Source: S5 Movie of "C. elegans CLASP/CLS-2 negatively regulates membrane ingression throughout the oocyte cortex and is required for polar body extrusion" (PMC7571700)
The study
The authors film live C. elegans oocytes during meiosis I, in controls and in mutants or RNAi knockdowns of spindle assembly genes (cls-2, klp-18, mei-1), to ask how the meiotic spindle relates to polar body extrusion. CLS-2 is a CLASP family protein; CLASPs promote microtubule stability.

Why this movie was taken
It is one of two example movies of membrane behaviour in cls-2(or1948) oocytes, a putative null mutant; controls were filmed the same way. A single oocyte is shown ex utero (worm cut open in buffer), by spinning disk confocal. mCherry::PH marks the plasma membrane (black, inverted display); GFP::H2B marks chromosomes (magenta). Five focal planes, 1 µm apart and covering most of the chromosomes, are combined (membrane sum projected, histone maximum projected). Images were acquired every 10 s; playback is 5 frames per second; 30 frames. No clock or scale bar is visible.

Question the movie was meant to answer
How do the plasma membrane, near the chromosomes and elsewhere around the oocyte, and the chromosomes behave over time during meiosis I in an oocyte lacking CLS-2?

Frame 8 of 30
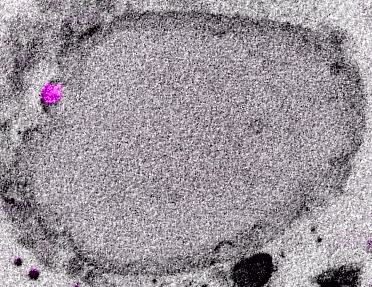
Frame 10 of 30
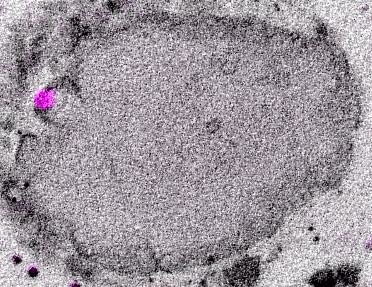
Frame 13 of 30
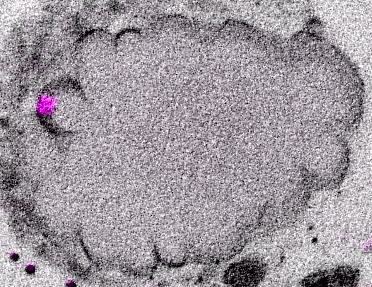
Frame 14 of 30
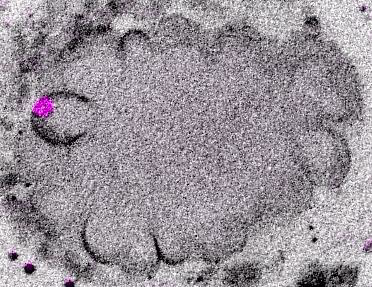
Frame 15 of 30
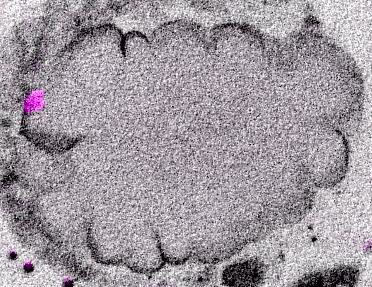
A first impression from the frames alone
The polar body pocket appears to inflate instead of constricting, then becomes a broad lobe. In frames 8-9 the mCherry::PH lines touch both flanks of the chromosome mass. The flanking membranes then move apart: the pocket is wider and deeper in 11-13, larger again in 14, and in 15-17 it opens into a lobe like those elsewhere. A normal ring narrows to a tube and closes. Here the space between the membranes grows from roughly the width of the chromosomes, which stay at the tip. Inference: without a competent ring or spindle midzone, cytoplasmic pressure from cortex-wide contraction may inflate the bud faster than its neck is drawn in, so extrusion would fail by over-inflation as well as by weak ring assembly. Rotation of the bud could mimic part of this.

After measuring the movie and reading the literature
Polar body pocket deepens but never pinches shut
In one worm egg lacking the microtubule protein CLS-2, the membrane pocket meant to pinch off spare chromosomes gets deeper, but its mouth does not widen before one side disappears from view, a failed pinch the authors already show rather than clear evidence of over-inflation.

The tests that would decide this could not be run: pocket volume from full z-stacks, ring labelling in the same oocyte, and a change in pressure. What follows describes one oocyte.

When an oocyte makes a polar body, a contractile ring should close around a small membrane pocket holding half the chromosomes. The first reader proposed that in this cls-2 null oocyte the pocket inflates instead, under pressure from contraction of the whole cortex.

The pocket is real. From frame 9 two membrane lines flank the chromosomes, and by frame 14 they bound a deep pocket. Depth grew from about 18 to 45 px. Belly width grew from about 39 to 55 px by frame 11, as the first reader saw, then levelled off. The mouth did not grow: 40, 35, 31, 34 and 32 px in frames 9, 10, 11, 13 and 14. Other thresholds gave wide mouths in frames 11 and 13, and frame 12 failed, so only frames 9, 10 and 14 are secure.

The later 'broad lobe' is a separate event. Between frames 14 and 15 the upper line vanishes in one step while the lower line moves about 5 px. That is not gradual inflation. The authors chose planes by hand at each time point, and landmarks blink accordingly. Frames 14 and 16 look alike by landmark, yet the upper furrow is still missing in 16, so retraction seems likelier, though a plane change is not excluded.

In the S3 control a neck of 25-30 px, read by eye, closes by about frame 19; neither of 2 controls opens into such a lobe. The 1 other cls-2 membrane movie shows a pocket that lengthens and opens. A mei-1 oocyte does something similar, so this is not specific to cls-2.

The paper covers the event. S3 Fig row 4 appears to be this oocyte, labelled two furrows with early failure, a class of 7 of 19. Myosin rings were fragmented or partial in 7 of 11 other cls-2 oocytes, anillin rings in 10 of 10. Pressure-driven out-pocketing is already discussed. The follow-up reports little correlation between excess ingression and extrusion failure.

My conclusion, at about 65%, is failed constriction with retraction of one furrow; the weak ring is inferred. Over-inflation gets 8%. S12 Fig, with fixed-plane overlays, and S2 Fig remained unopened, and two earlier papers were unavailable.

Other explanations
1. Plane reselection or tilt accounts for most of the change, including the f15 opening: about 22% alone, and it surely contributes. For: landmark switching and the Methods. Against: f14 and f16 have similar landmark counts but different pockets, and the lower furrow persists. Not excluded.

2. Over-inflation by cytoplasmic pressure: about 8%. For: belly growth in f9-11 coincides with cortex-wide furrowing; pressure-driven out-pocketing is a published model. Against: in the frames that measure stably the mouth is not forced wider, the belly levels off while furrowing elsewhere continues (by eye), and depth could come from furrow ingression. Pressure was neither measured nor altered.

3. A ring abnormally large from the start: about 5%. For: larger rings are reported for mei-1 and for centralspindlin loss. In this oocyte the earliest mouth (40 px, f9) is wider than the control neck of 25-30 px by eye (S3 f13-15), which favours this rival somewhat. Against: the mouth then falls to 31-35 px, near the control; the control was not segmented and n is 1 each.

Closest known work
Nearest opened: PMC7571700 (source). Same oocyte by eye and same failure class. What is left as new is only a measurement in one oocyte: depth grows without the mouth widening.

PMC10569601 (opened, passages): follow-up. Excess ingression in cls-2, knl-1 and bub-1, and unstable rings; it says there is little correlation between increased ingression and extrusion failure, while cautioning that its failure criterion may miss defects. No pocket-inflation measurement in the passages read.

PMC3201802 (Fabritius 2011; tried, not openable): per its title and the source paper, initial ring diameter is minimised by centralspindlin. Differs in concerning rings large from the start.

PMC5576904 (Flynn and McNally 2017; tried, not openable): per the source paper, csnk-1 loss raises contractility and often expels the whole spindle. Similar pressure logic, opposite outcome.

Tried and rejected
Not run: the same segmentation on S3, S4 and S6 (read by eye only), and fixed-plane overlays in S12 Fig; the call limit is used up. Automatic tip detection failed in f12 and at some thresholds in f11 and f13, so those frames rest on the ridge map. The lower right landmark may itself move, so it is an imperfect plane marker; the line inside the oocyte, present in f1-3, 5 and 7 and weak in f4, 6 and 8, supports plane switching independently. No volume can be obtained from these projections. S13 is a different oocyte in a rotated view and was used only qualitatively.

